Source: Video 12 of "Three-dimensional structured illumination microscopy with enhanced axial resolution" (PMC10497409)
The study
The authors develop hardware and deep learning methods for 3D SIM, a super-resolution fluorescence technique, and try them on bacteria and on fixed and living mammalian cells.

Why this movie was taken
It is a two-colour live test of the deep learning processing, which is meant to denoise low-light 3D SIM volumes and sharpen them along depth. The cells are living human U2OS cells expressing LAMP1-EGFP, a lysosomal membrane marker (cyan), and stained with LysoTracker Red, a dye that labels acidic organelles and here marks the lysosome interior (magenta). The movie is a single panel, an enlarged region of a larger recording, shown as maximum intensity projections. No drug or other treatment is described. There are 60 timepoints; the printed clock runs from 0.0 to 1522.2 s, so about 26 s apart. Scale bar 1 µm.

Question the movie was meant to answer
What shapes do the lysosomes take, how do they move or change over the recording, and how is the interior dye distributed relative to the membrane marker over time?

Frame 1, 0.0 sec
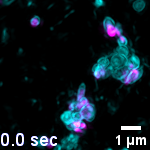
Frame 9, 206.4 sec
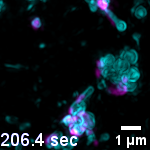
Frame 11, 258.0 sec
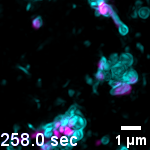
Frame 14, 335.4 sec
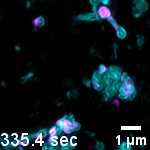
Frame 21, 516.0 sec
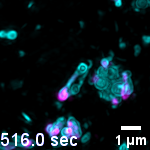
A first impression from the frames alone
Dye-rich lysosomes stay at the cluster's rim around a dye-poor core. Frames show a mostly dye-poor packed interior with LysoTracker in one large and a few small members at the edge. This persists through repeated sliding, loosening and the arrival of a new member. Random mixing over 25 minutes should sometimes bring a bright member inside the projection. Inference: differential adhesion, more motors on acidic members, or a core of older or inactive lysosomes held by contacts. In other work lysosome position and pH are linked across the cell; sorting within a cluster about 2 µm wide would be a finer scale.

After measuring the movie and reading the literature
Dye-bright lysosomes at one cluster's edge
In one cluster of lysosomes in one cell, the few members filled with an acid-seeking dye stay at the edge for 25 minutes, but other clusters rarely combine edge dye with a dark core, so it is more likely a lasting local arrangement than a sorting rule.

In one cluster about 2 µm across in a living U2OS cell, most LAMP1-lined compartments hold little LysoTracker Red, while one larger patch and a few small ones near the edge are bright. The observation holds: dye within 0.5 µm of the centre averages 4.6 grey levels against 26.9 in the surrounding ring, with the core never brighter in 60 of 60 frames. Frames 26 and 41 show brief encroachment. Raw data in Video 10 show the same early contrast, but late in the recording the processed core looks emptier than the raw one, so "dye-poor" is safe and "dye-free" is not.

What does not follow is that the cluster sorts acidic members to its surface. Tests that would settle this (following single members in the volumes, pH, enzyme activity, motors) cannot be run here. The test that could be run, repetition, gave a mixed answer. With the first outlines, 1 of 46 other cluster views in two cells was rim-biased, while the featured cluster was flagged at both ends. With a stricter threshold, 6 of 27 and 5 of 23 others pass, more than chance. But the full pattern, edge dye around a core this dark, is rare: 2 of 57 dye-poor listings reach its core-to-rim ratio, and the typical ratio is above 1. A dye-poor newcomer docking at the upper edge near frames 46-51 also argues against a reserved edge.

Persistence adds less than it seems. Two small bright members could be linked for 47 frames each, and dye order round the cluster is kept above shuffled controls once slow rotation is allowed, barely so at the longest lag. The 60 frames are therefore few independent draws of about three bright domains; one such draw is this edge-biased by chance in about 6-8% of cases, in a cluster picked because it looked that way. LAMP1 texture loses its identity faster and turns with the dye only modestly, so exchange of dye-poor members is not excluded and a rigid cluster is not shown.

Seen: where the dye is, and that it stays. Inferred: a loosely cohesive group, or one multi-bud structure, with a few dye-filled compartments lying laterally. Untested: any cause.

The source paper already says the dye fills only some lysosomes or regions, stably for about 25 minutes, and suggests pH differences; Fig. 5k pictures this cluster without comment on rim and core. Acidic and neutral lysosomes coexist in NRK cells (PMC5026700). What remains unprinted is an arrangement in one cluster.

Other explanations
1. Sorting by acidity or age (adhesion, motors, inactive core). About 0.12. For: 25 min persistence; strong bias at the last timepoint; above-chance rim bias under stricter outlines (6/27, 5/23). Against: 1/46 under the first outlines; median core/rim dye ratio of other dye-poor clusters is 1.17-1.37, dye at the centre at least as often; a dye-poor member docks at the upper edge near frames 46-51, so the edge is not reserved for dye-rich ones.
2. Projection or processing. About 0.13, for exaggerated contrast rather than a false pattern. For: raw contrast is weak late. Against: a bright member above or below the core would show in a maximum projection; raw shows the early contrast; most rotated Video 10 views keep the dye in lateral patches, with dye over the body edge-on near 270-285°, as patches seen along y should look.
3. Undecided or other, about 0.10: for example a dense structure that excludes dye without being neutral.

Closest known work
Nearest opened: PMC10497409 (source). Same: this cluster is pictured, and stable unequal dye between and within lysosomes is stated. Left as new: only that dye lay at the edge around a dye-poor core in this one cluster.
PMC5026700 (opened): in NRK cells active endolysosomes take up LysoTracker while neutral terminal lysosomes do not (about 18% of dextran-loaded organelles above pH 6.0). Same: dye-positive and dye-negative organelles coexist. Differs: no order within a cluster in the passages read.
PMC9282722 (opened, only its abstract came back): lysosome spacing relative to mitochondria.
PMC12864862 (not opened, abstract): perinuclear lysosomes more acidic, less mobile; whole-cell scale.
PMC5691037, PMC8938454 (not opened, abstracts): control of whole-cell lysosome position.

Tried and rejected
- First masks fused with neighbouring tubules; larger opening used, and 8 frames of 1800 px or more dropped from placement tests (52 kept).
- Depth-ranked peaks alone looked central because of mask margins; replaced with placement limited to where a 0.18 µm radius spot fits.
- Best-rotation correlation without a baseline was not evidence; rerun with shuffled nulls.
- "No rim bias elsewhere" as first written was too strong: it does not survive a stricter outline threshold, so it is narrowed to edge dye plus a dark core.
- Rigid rotation of the whole cluster is not supported: LAMP1 texture decays quickly.
- Video 9 not opened: no dye channel. GFP bleed-through into the faint raw core signal not testable.
- Seven searches found no rim-core sorting; weak evidence of absence.

